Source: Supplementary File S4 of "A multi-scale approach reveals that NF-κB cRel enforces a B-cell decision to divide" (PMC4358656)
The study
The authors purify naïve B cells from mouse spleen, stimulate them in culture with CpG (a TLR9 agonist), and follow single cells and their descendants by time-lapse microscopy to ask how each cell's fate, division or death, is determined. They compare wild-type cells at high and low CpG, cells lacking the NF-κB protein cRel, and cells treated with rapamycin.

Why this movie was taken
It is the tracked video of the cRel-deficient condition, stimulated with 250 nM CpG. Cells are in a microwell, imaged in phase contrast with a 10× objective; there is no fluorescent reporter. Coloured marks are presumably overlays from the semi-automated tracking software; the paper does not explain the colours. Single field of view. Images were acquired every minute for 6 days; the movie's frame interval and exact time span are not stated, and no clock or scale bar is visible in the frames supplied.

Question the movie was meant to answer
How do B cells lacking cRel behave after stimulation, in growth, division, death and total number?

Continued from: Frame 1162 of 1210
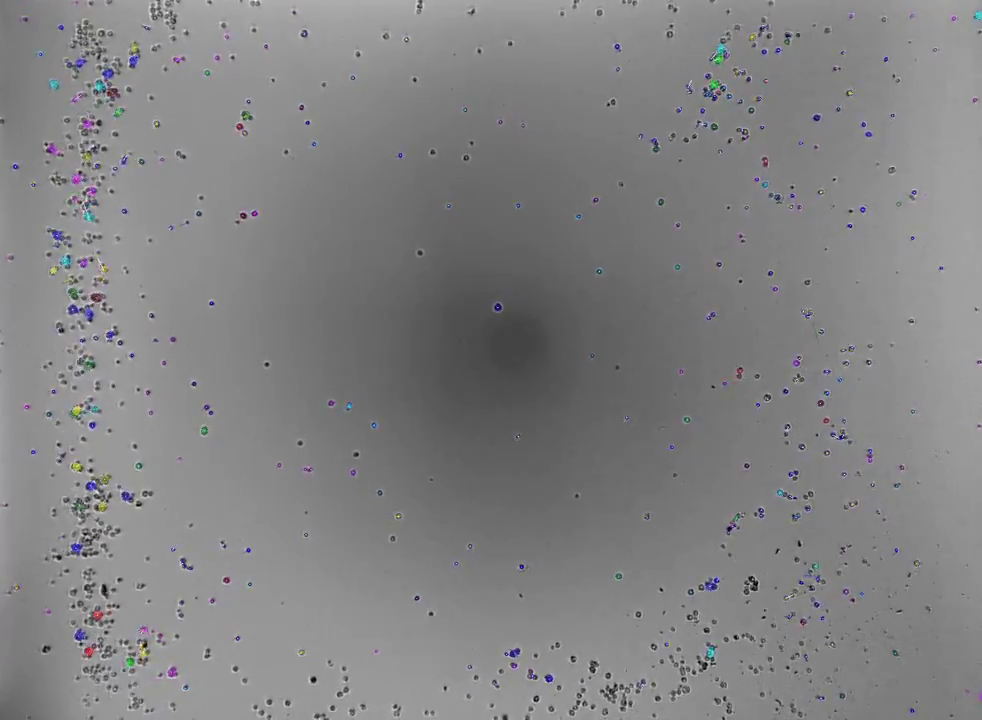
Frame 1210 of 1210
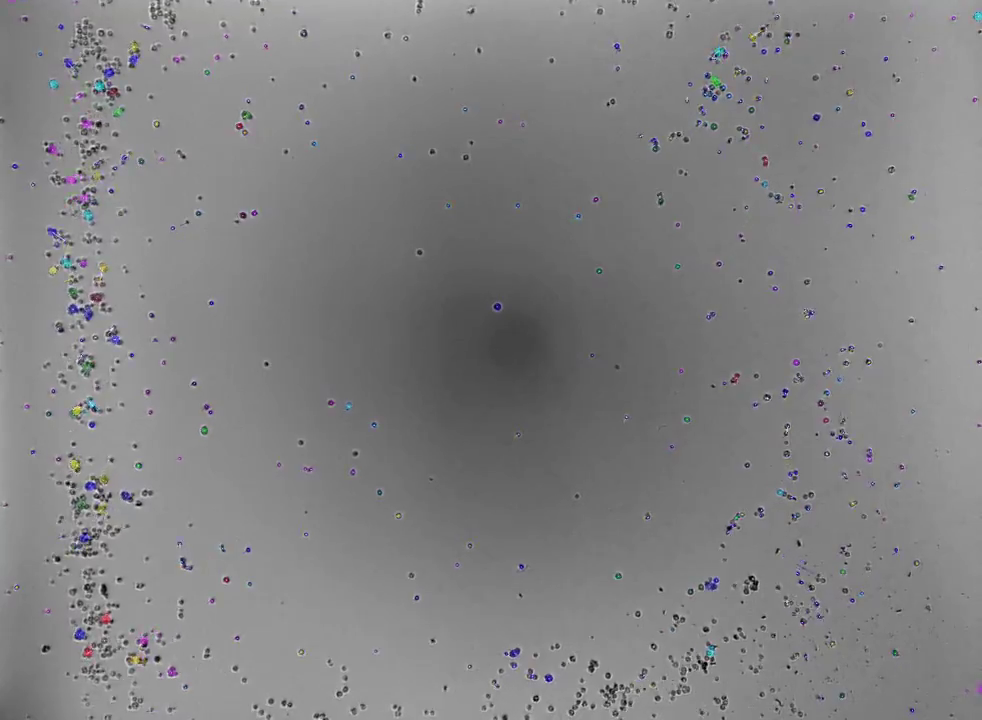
The cRel-deficient culture ends in the same plateau. I see no convincing new growth or division over this last stretch, about 138 to 144 hours on the assumed six-day scale. The shrunken central blast and most isolated cells still hold their size and place, and the denser band is only locally rearranged, as where a loose group of cells draws together near its middle. A few cells remain mobile: an unmarked cell below the centre appears to move several diameters, and one near the sparser band joins a neighbour. Some survivors are therefore likely, although drift is possible. Specks and dark compact bodies persist in the lower sparser band, as expected of uncleared apoptotic remains.

Across the movie, some cells grew and divided repeatedly without cRel, but expansion stalled after about two and a half to three days, and some large blasts shrank and probably died without dividing. RelA probably supports the start, while weak survival or growth signalling limits the burst. Spent CpG or medium could do the same, so attributing the stall to cRel requires wild-type cells.

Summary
Naïve B cells rest as small cells until CpG engages TLR9, which signals through MyD88 and NF-κB to support survival, growth and cell-cycle entry. Without cRel, these cells must rely on RelA and other TLR9-driven signals. Times assume the movie spans six days. At first the cells were small and mostly single. By about 18 hours a minority had enlarged into blasts, while many neighbours stayed small. First divisions began near 24 hours, and traced daughters divided again about 7–11 hours after birth. Cells also gathered into bands near the well's sides, and by about 65 hours many were motile, some in clumps. Objects in view rose about 2.4-fold, from about 330 to 800 by about 68 hours, although cells entering the field may have contributed, and then stayed level. The number of enlarged cells peaked near 52–55 hours and then fell. Near 76 hours one large, undivided blast broke into lobes and shrank, and another did much the same within hours. The last clear division I saw was near 70 hours. Many bodies became still, and specks and dark, compact bodies accumulated, suggesting death, while a few cells stayed mobile to the end.

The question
The movie answers this partly. Loss of cRel does not prevent growth (frame 157), division (frames 310 and 463) or repeated division in some cells. Many others never visibly enlarge, so the response is split. Total number rises between frames 1 and about 570, then stays on a plateau through frame 1210. Death is shown case by case: individual blasts shrink without dividing (frames 310 and 703), and still bodies and late specks (frames 856–1210) suggest more. Corpses remain and many cells are untracked, so neither deaths nor living cells can be counted. Counted the same way, the three companion movies rise by about twofold or less, so the field count alone does not reveal a weaker response here; their conditions are not labelled, and a later fall in cell size is seen in them too. Whether growth, division or survival is reduced by loss of cRel requires matched wild-type lineages.

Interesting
First, neighbouring cells take opposite fates: some become blasts while others stay small and fixed for days. This could reflect pre-existing differences in TLR9 or RelA signalling, or early death. I am confident of the split, not its cause. A RelA reporter with a viability dye, followed from the start, would test it.

Second, from about 65 hours some groups move several cell diameters without separating. This suggests lasting adhesion, perhaps through LFA-1 and ICAM-1, which might share survival signals. I am fairly sure they stay together; family clusters or passive transport remain possible. Mixing differently labelled cells and blocking LFA-1 would distinguish these.

Third, growth does not commit a cell to division. Of two sister blasts born near 51 hours, one divided about 11 hours later, while the other stayed large for 25 hours, then broke into lobes and shrank. Without cRel, weak survival signals may let death overtake growing cells. I am confident of the sisters' different fates, less so that the shrinkage is apoptosis or due to cRel loss. A caspase reporter in wild-type and cRel-deficient cells, with and without restored Bcl-xL, would test this.

